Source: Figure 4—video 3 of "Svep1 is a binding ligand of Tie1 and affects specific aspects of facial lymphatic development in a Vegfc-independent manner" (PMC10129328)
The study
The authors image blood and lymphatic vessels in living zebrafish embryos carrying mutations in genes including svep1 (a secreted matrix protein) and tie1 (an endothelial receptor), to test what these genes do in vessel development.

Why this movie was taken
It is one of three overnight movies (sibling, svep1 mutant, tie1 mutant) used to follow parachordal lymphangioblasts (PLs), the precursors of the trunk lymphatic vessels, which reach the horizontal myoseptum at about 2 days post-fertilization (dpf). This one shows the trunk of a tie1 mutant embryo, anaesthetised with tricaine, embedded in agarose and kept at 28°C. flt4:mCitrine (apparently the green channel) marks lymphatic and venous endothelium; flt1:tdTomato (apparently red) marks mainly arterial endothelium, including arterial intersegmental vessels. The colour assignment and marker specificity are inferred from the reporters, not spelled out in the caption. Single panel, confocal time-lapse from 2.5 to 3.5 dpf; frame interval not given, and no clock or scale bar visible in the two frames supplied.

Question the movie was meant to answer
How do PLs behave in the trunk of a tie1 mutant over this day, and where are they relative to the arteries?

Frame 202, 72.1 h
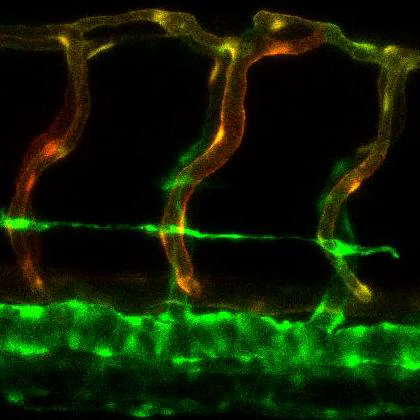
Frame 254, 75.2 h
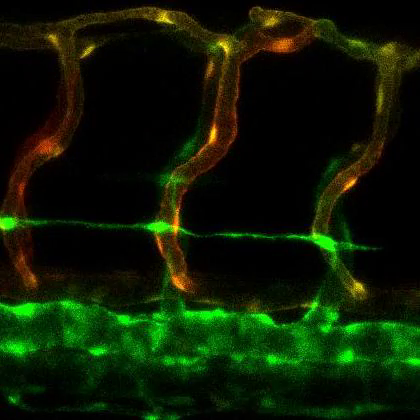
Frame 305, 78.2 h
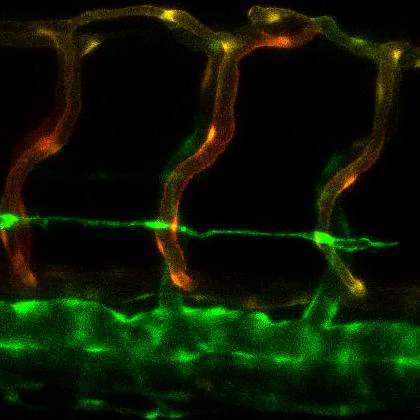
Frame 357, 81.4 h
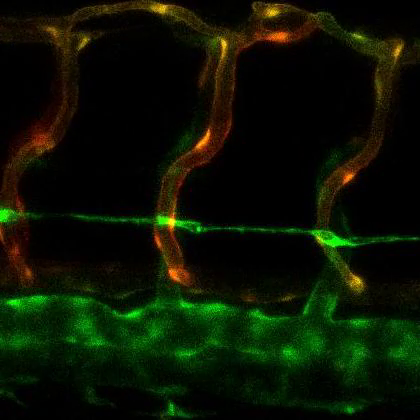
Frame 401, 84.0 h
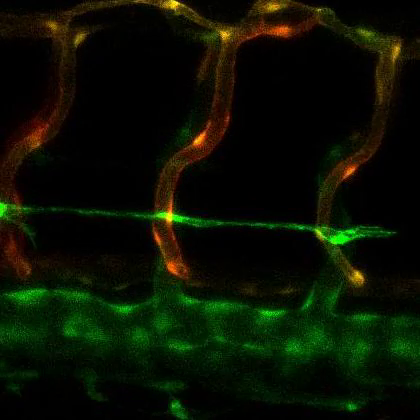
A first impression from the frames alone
Linked PLs shift in the same direction one after the other, as if the chain were mechanically coupled. The far PL's outward process runs out of view by about 79.0 h, its body mass moves past its vessel by about 79.9 h, and the middle PL then pushes across its own vessel the same way between about 79.9 and 81.9 h, while its link to the PL at the flt1-rich vessel fades. The bridge is continuous throughout. Earlier (73-75 h), restoring the bridge coincided with retraction of the outward process and return of the far body to the vessel. These timings suggest a tug-of-war along the row: tension in the myoseptal chain may compete with turning onto an artery. Causation is inferred from one embryo.

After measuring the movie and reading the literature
Joined lymphatic precursors shift alike; pulling unproven
In one tie1-mutant zebrafish, two neighbouring lymphatic precursor cells joined by a thin process twice shifted the same way along the muscle boundary, but the movie cannot tell whether one pulled the other or each crawled by itself.

The tests that would settle this, cutting the bridge or comparing many pairs, cannot be run here. What can be counted is two same-direction outward excursions in one pair of cells in one embryo; only one shows the proposed body order. Neither other movie repeats it: the sibling pair shows no correlation (r=0.07, a weak control) and svep1 has no comparable pair.

PLs normally leave the horizontal myoseptum along arteries; in this tie1 mutant they stay. The late displacements are real. Against its own artery, the far body moves from about -2 to +13 px by 79.7 h, and the middle body steps to about +17 px at 82-83 h. The bridge stays visible, and the link on the other side weakens relative to it.

Order depends on the part measured. A bright bead at the middle cell's front begins advancing at 79.2 h, with the far body. A dim cone opens behind it, and the body enters this cone at 82.1 h. This resembles crawling behind a protrusion. An earlier excursion, missed by the first reader, also began with protrusion: the far cell started outward at 70.5-71.8 h, while the bridge was interrupted.

Several measurements point the other way. Positions after 70.4 h correlate at r=0.69, beyond both circular-shift and phase-randomised nulls. The middle body's early jump coincides with the bridge re-forming. In the late episode, a kink in the bridge straightens at about 79.7-80.3 h, just after the far cell moves out, as if slack were taken up. Yet step-to-step movements do not correlate significantly (r=0.20), the whole-movie correlation does not exceed its null, correlation is negative before 70.4 h, and the best 2 h lag passes one null but not the other.

I therefore call the mechanism undetermined: independent protrusive movement about 50%, pull through the bridge 25%, contact signalling 12%, a shared cue 10%. Nothing in the movie tests whether tension prevents turning onto an artery.

The source paper already plots horizontal back-and-forth tracks at normal speed (Fig. 4 and its two supplements), but I found no analysis of bridges or neighbours. Cycling protrusions of lymphatic cells leaving the myoseptum are described in PMC9042226. My searches found no report of tension along PLs. What is left as new is one suggestive kink-straightening event, worth a laser cut but not a claim.

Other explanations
1. Mechanical pull through the bridge, 25%. For: kink straightens as the far cell moves out and the bead advances at the same time; bridge intact in the late episode; middle body jumps when the early bridge re-forms; joint return could be a pull from the left along the whole chain. Against: the far cell's first outward shift begins across a gap, body steps lag about 2 h, step correlation not significant, best-lag circular fraction 0.32. The further claim, that tension competes with turning onto an artery, has 0 events to test it.
2. Contact signalling (loss of contact frees protrusion, contact causes retraction), 12%. For: outward movement during the gap, return after the bridge is restored. Against: the late excursion happens with the bridge intact; 1 of 2 episodes fits.
3. Shared external cue or tissue strain, 10%. For: in-register movement at 72-75 h. Against: positions are artery-relative; offset body steps late.
4. Drift, focus or display artefact, 3%. Against: smooth artery tracks, thresholds agree.

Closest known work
PMC10129328 (opened): nearest; same cells, horizontal back-and-forth tracks at normal speed without turning. No neighbour or bridge analysis.
PMC9042226 (opened, passages): lymphatic cells leaving the myoseptum dynamically extend and regress protrusions. Same protrusive behaviour; differs in concerning migration towards mural cells on arteries.
PMC9129880 (abstract only): leader/follower chains in trunk neural crest; different cell type.
PMC5482063 (abstract only): contact repulsion with local retraction and distal protrusion in bone cells; analogue for rival 2.
Left as new: two bridged PLs shifting in the same direction, with a kink straightening, in one pair; not found in searches 22-25, 30, 33.

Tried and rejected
Fixed-row kymographs failed through drift. Upper tracking of the far vessel failed before about 67 h and was not used. The bridge 'sag' measure was noisy and did not capture the kink straightening seen; that event is judged by eye. The first bead tracking mixed bead and kink, so it was redone. My first argument, that the joint return at 73.5-75.6 h contradicts pulling, was withdrawn: it contradicts contraction of that bridge alone, not a leftward pull along the chain. My first report also omitted the nulls favouring correlation. Vein-normalised link intensity rises because the vein dims, so the link/bridge ratio was used. Middle-body centroids before about 70 h include nearby venous signal.

